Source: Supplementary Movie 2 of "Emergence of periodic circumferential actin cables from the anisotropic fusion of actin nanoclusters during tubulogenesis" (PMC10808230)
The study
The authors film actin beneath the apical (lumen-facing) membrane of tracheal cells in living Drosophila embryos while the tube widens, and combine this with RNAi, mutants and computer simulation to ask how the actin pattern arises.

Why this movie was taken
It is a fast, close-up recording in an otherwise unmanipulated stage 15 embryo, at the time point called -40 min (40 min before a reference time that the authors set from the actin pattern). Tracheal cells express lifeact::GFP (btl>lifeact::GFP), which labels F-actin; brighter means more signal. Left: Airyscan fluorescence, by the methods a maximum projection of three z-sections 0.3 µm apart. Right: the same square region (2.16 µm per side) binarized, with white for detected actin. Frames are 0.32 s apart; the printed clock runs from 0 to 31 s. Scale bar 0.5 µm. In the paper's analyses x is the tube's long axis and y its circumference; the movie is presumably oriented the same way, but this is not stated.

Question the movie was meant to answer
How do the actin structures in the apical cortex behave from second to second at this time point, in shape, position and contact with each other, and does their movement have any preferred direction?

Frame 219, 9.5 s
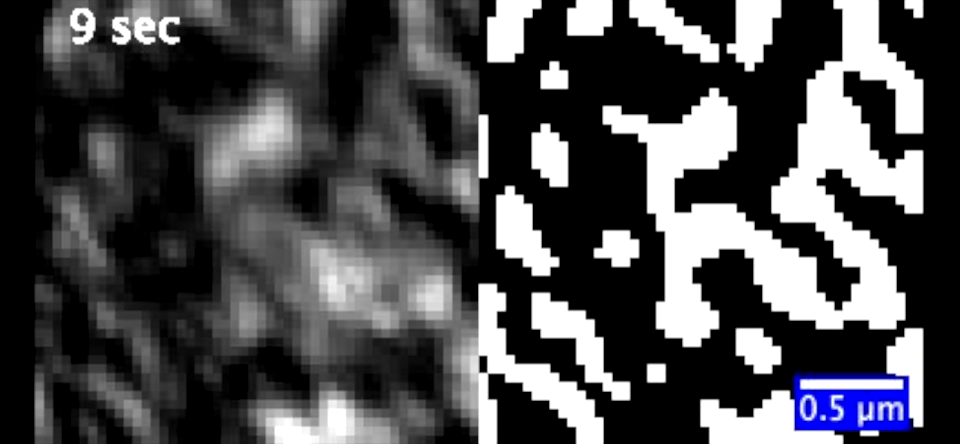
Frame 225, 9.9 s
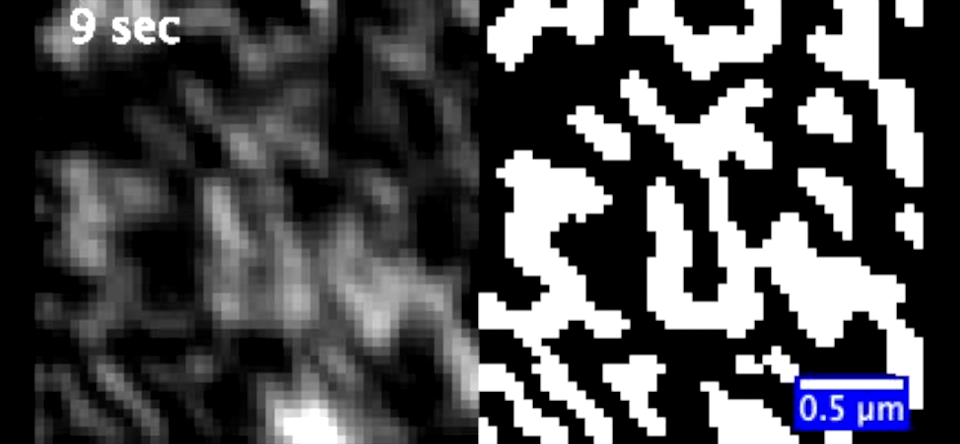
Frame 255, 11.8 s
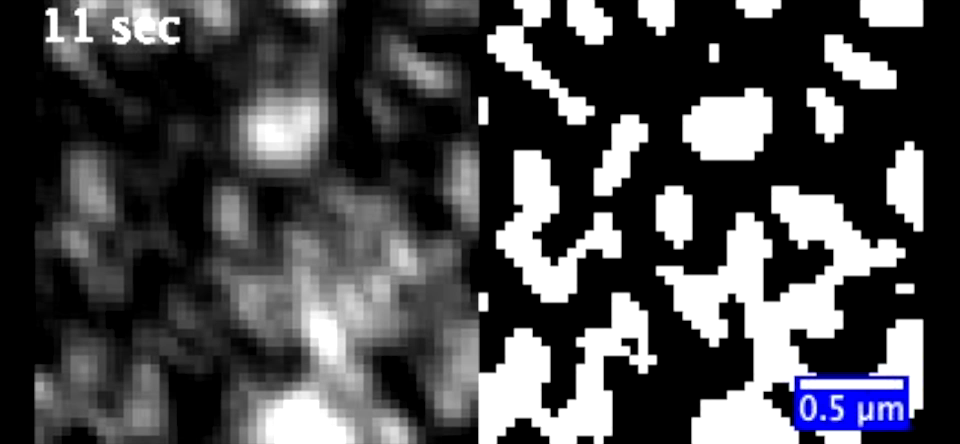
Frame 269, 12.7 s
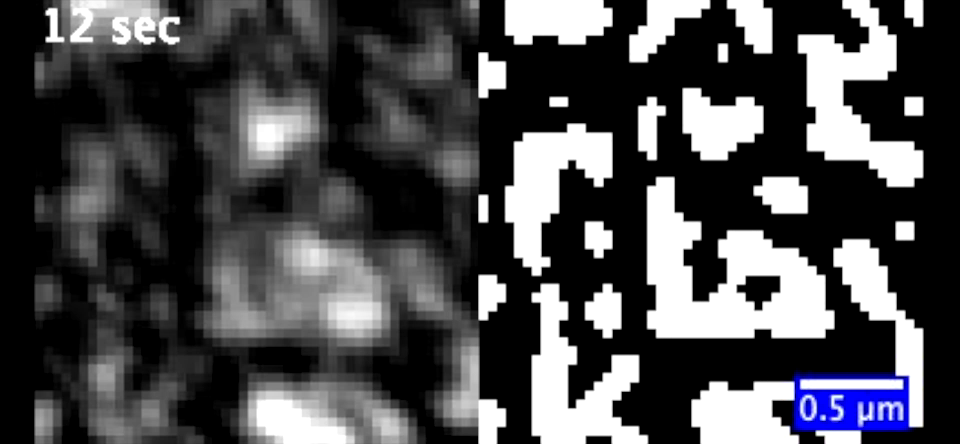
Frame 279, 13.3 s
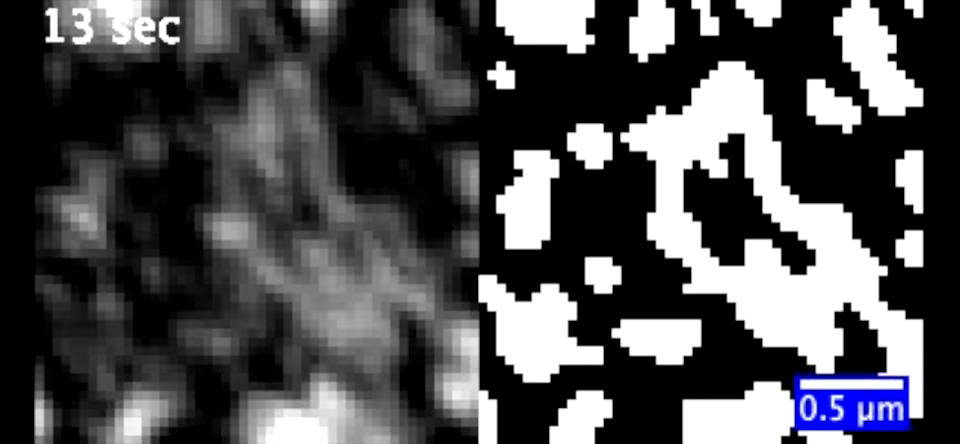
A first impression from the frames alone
A single circumferential rod assembles in place and persists before any ordered array. A weak elongated place brightens from about 8 s, reaches two to three times its early signal by about 15 s and remains in time averages to 31 s, about 0.6-0.9 µm long. It shifts by only about 0.1 µm, although single-step outlines are straight, broken, hooked or focal. It therefore appears to form where it stays, by local assembly, capture of filaments or crosslinking, and not by a travelling bundle arriving. This could be an early bundle of the later pattern, and it means the actin at -40 min is not all short-lived clusters. The rod that faded beside the upper-centre focus had a similar orientation, so such rods might form and be lost repeatedly before some are stabilised.

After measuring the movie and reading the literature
One faint actin streak brightens and stays
Forty minutes before orderly actin hoops appear in a fly airway, one faint streak of actin in one filmed field doubled in brightness over about eight seconds and stayed near the same place to the end of the 31-second movie, but whether actin gathered there or the streak moved into focus is untested, and nothing shows that it is an early hoop.

Three tests that this finding needs cannot be run on these files: separate z-slices to exclude focus, a junction marker to exclude a cell boundary, and bleaching or a second label to identify assembly. The case is one rod in one field, and neither of the two other movies opened shows the same event.

What is seen is real. Before the tracheal tube gains its hoop-like actin cables, a streak at the left of the field rises from 44 at 0-8 s to 107 at 15-18 s and remains above 90 to 31 s, while the rest of the field is flat. It lengthens from 0.45 to 0.77 µm, then shortens to 0.58, and creeps 0.18 µm sideways. The upper part brightens at 7-12 s and later partly fades; the lower part brightens at 13-16 s. Summed signal across the rod and its neighbourhood rises by about half, although up to 30% of the gain could have come from the dimming strip beside it.

Several results temper this. A rod-shaped signal is already flagged there in two of the first three windows, so it strengthens rather than appears. The authors' mask covers the place almost equally early and late (0.50 and 0.52). The change is high but not extreme for single positions in the field. The biggest change in the rest of the field comes at 9.2 s, during the first step, and frame-to-frame correlation there is higher afterwards. A slight tilt of a curved cortex could do this. Steady sharpness and the separate second step argue the other way. I put local gain at about one half and depth change at about one third.

Persistence is not special to this rod. Frame correlation drops to 0.71 in one frame, barely changes for two seconds and is still 0.43 at 12.7 s; the upper-centre spot stays bright throughout. Much apparent reshaping between frames in this field therefore behaves like noise, or very fast flicker, over a slow pattern. The paper scores fusion on single-frame masks for 11 more frames and would not register such slow structures.

There is no good evidence for a first cable. Vertical and horizontal ridges persist equally here. In Movie 1 at -40 min, lasting rods number 1 of 5 circumferential, 2 of 5 diagonal and 1 of 3 axial. A ridge measure there favours the circumference, barely beyond its interval; the difference is clear only at 0 min, in keeping with the paper's trend. This is a single slow example, probably of the cluster joining the paper already describes.

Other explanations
1. Depth or tilt change bringing an existing rod further into the 0.6 µm projection: about 0.35. For: field change at 9.2 s, higher frame correlation after about 11 s, left and centre gain with right loss; Movie 3 dims and recovers (mean 88 to 29 to 78). Against: two-step rise, steady sharpness, right focus returning at 22-31 s without loss of the rod.
2. Cell junction or membrane fold: about 0.1. Straight, persistent, near the field edge; but short, and doubles in brightness. No marker, not excluded.
3. Sideways movement: about 0.04 as the whole cause. No oblique track. The strip at x 13-18 loses 2.7k while the rod gains 9.1k, so up to about 30% could have come from there.
4. Noise, display scaling or bleach correction: below 0.01. Local, many frame SDs, flat field mean.
5. Circumferential rods selectively kept at -40 min: not supported. Retention at 10 s, vertical vs horizontal: Movie 2 difference CI -0.14 to 0.22; Movie 1 at -40 min 0.55 vs 0.34 (CI 0.02 to 0.38, one embryo, several comparisons), -30 min CI -0.05 to 0.39, -20 min CI -0.10 to 0.20, 0 min 0.58 vs 0.12 (CI 0.23 to 0.68). Rod counts show no such excess.

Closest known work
Nearest: PMC10808230 (opened), same cells and movie; fusion and fission with circumferential stabilisation gives cables. Left as new: the time course of one streak beyond seconds, and that the averaged pattern at -40 min keeps a correlation of 0.43 at 12.7 s, in one field.
PMC4764556 (opened, passages): tracheal actin rings at stage 16 before taenidia; in kkv mutants bundles form and dissociate. Same tissue; 5 min intervals, later stage.
PMC7877910 (opened, passages): cortical stress fibres arise de novo from the cortex with myosin pulses. Similar in-place assembly; cultured cells, adhesion-linked.
PMC8610420 (opened, passages): DAAM-dependent stress fibres in follicle cells, half-life 34 min. Same formin; basal, minutes-scale.
PMC5117871 (not opened; abstract opening in search): flow alignment of filaments in C. elegans.

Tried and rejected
- Locating Movie 2 inside Movie 1 by template matching on means and on frame residuals: no better than mismatched controls; the wider context of the rod is unknown.
- Lateral arrival as the whole cause: rejected.
- Field drift: best shift at most 1 sample between successive 10-frame averages.
- Automated rod tracker: the rod is the longest of 9 tracks in Movie 2 but only 3 windows; positive control, an 8-window vertical rod in Movie 3.
- Movie 1 at -10 min left out of the final persistence comparison because vertical-ridge retention is low even at 2.5 s (0.38, then -0.2 at 5 s), suggesting field movement; it would have counted against circumferential persistence.
- Movie 2 ridges are mostly vertical (0.68) while Movie 1 at -40 min has 0.32; this field may not represent its stage.
- Not run: z-slice, junction marker, bleaching and two-label tests; no data for them.

